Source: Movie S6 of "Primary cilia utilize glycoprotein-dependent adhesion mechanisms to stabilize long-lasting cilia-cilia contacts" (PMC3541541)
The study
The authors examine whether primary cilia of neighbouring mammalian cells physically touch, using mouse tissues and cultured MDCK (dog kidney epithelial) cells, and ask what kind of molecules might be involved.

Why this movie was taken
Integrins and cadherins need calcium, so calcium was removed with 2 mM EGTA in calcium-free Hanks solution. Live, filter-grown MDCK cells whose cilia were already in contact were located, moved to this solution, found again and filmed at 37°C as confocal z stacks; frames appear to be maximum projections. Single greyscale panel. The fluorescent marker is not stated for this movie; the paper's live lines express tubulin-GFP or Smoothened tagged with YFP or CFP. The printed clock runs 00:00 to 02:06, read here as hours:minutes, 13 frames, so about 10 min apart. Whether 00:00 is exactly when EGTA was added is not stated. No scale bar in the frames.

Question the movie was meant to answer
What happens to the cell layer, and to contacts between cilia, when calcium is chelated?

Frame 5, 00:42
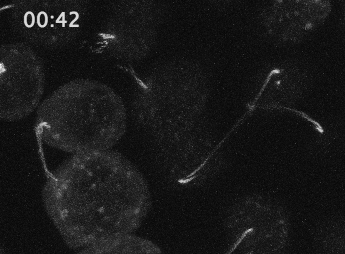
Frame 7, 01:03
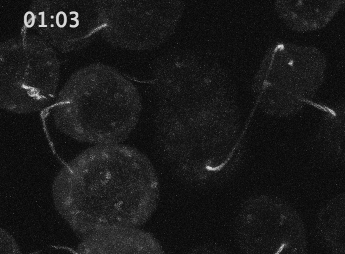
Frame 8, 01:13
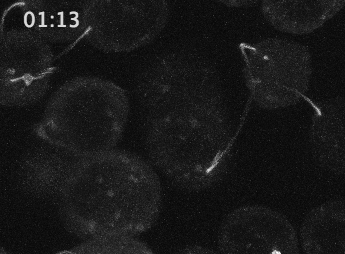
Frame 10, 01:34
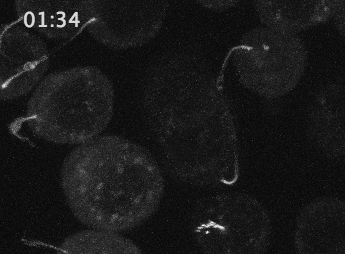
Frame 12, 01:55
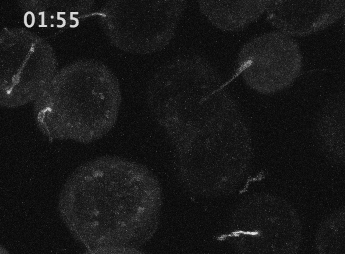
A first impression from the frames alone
A ciliary contact may form during calcium chelation. Seen: until 01:03 the two cilia look independent. The neighbour's cilium is a ragged clump at 00:42 and points elsewhere at 00:31. The upper-left cell's cilium is a clump with a frayed far end at 00:52-01:03. At 01:13 they point at each other, and at 01:24-01:34 a thin line runs almost straight between the two bright bases through the knot. At 01:45 both arms still join but kink. Inference: the join may be new, made late in EGTA. Shared alignment and kinking fit a mechanical link. If so, calcium would be unnecessary for forming contacts as well as keeping them, which the summary called untested. Alternative: the contact existed earlier as an upright arch, or as a thread too faint or too high to see, and was laid flat as the cells rounded.

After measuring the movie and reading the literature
Second ciliary bridge appears late in calcium chelation
In one pair of calcium-starved kidney cells, two cilia seen apart at about 73 minutes form one continuous line at 84 to 105 minutes, which looks like, but does not prove, a new contact; the paper already concludes from another cilium in this film that contacts can start without calcium.

Primary cilia of MDCK cells can stick to each other for hours. This movie removes calcium to ask whether calcium-dependent adhesion molecules are needed. The first reader saw a second bridge, upper left, that seemed to form more than an hour into EGTA.

What cannot be tested comes first. The movie is a one-colour maximum projection taken every 10 minutes, so touching, height and cilium identity are inferred, and free calcium was not measured. There is one pair and one event.

The observation holds. The neighbour's cilium is ragged at 00:10, 00:21 and 00:42 and points over another cell at 00:31. At 01:13 it approaches the knotted cilium, but the short gap between them has no ridge (-0.8 and -1.4 grey levels) and the arms differ by 18 degrees. At 01:24 a continuous line crosses the gap with arms within 3 degrees. It remains at 01:34, fainter, and at 01:45, bent. Empty background never reached these values, and shifting the end points by 2 pixels changes nothing. The known main bridge is no stronger. Against this, a null that admits cell bodies, edges and faint cilia reaches 6 in about 5% of segments, so contrast proves a line, not a contact. After 01:45 the clock hides the gap.

The best explanation is a new contact made at 01:13-01:24, at about 0.55. Figure 3B and S3 show similar events in ordinary medium. Two rivals stay open: an older arch flattened by rounding, as S8's side view illustrates, and overlap at different heights. The knotted cilium is out of frame early, and at 01:03 a dotted trace links it to a third cilium, so its earlier state is unclear. The other chelating movie, S7, gave no clear new contact in the frames examined.

The reader's premise that calcium-free formation was untested is wrong. The abstract, Results, S6 legend and Figure 4A say an additional cilium joined an adhesion in EGTA and conclude calcium is unnecessary for initiation. The arrowhead marks a different cilium; the upper-left bridge is unmarked in the 94-minute panel. The marked cilium already ends close to the main bridge by 00:10, so the upper-left pair may show onset better, an inference from projections.

Searches of titles and abstracts found later work on interciliary contacts but no other calcium-removal test of contact formation.

Verdict: observation confirmed in one pair, interpretation plausible but unproved, conclusion already published from this movie.

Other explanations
1. Contact already present, as an upright arch or faint thread laid flat by rounding (about 0.2). For: S8's side view shows arches flattening; L is out of frame early; a third cilium's trace reaches L at 01:03. Against: N points elsewhere at 00:31; two separate ends at 01:13. 
2. Overlap in projection without touching (about 0.2). For: no depth information. Against: continuous in 3 of 3 frames through alignment and then a bend. 
3. One long cilium or a membrane tether (about 0.04). For: the gap segment is thin. Against: a bright base-like end on each side and L's own tip beside the line at 01:24; two-colour data show distinct cilia. 
4. Noise, drift or display artefact (about 0.01). Against: empty-background null, jitter test and positive control.

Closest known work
Nearest: PMC3541541 (opened; source), same movie and same conclusion that contacts can start in EGTA; differs only in which cilium is cited. Left as new: one further, unmarked example. 
PMC13732483 (opened, passages): interciliary contacts in C. elegans, cites MDCK contacts, tests N-glycosylation; no chelation test in the passages read. 
PMC11502866 (opened, passages): beta-cell cilia-cilia contacts by electron and expansion microscopy; static, no calcium removal in the passages read. 
PMC7759384 (opened, passages): N-glycans in Chlamydomonas flagellar adhesion to surfaces; calcium mentioned as a downstream signal. 
PMC3679542 (not opened, abstract only): calcium-dependent coupling of transport trains to flagellar glycoproteins; a different process.

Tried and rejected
Minimum-cost paths detoured through clock digits and cell edges, and at 01:34 gave no valid route, so short hand-placed segments with a null and end-point jitter were used. Raggedness as a marker of a free cilium: unreliable alone. A null including cell bodies and cilia does not separate the fainter bridge segments. End of contact at 01:55-02:06: hidden by the clock. Comparing its lifetime with Figure 2G's 2 h minimum: not possible, as the end is hidden. Micrometre distances: not given, since the frames have no scale bar. S7 frames 17-28: a second cilium arcs beside the bridge, but no clear new contact could be scored.

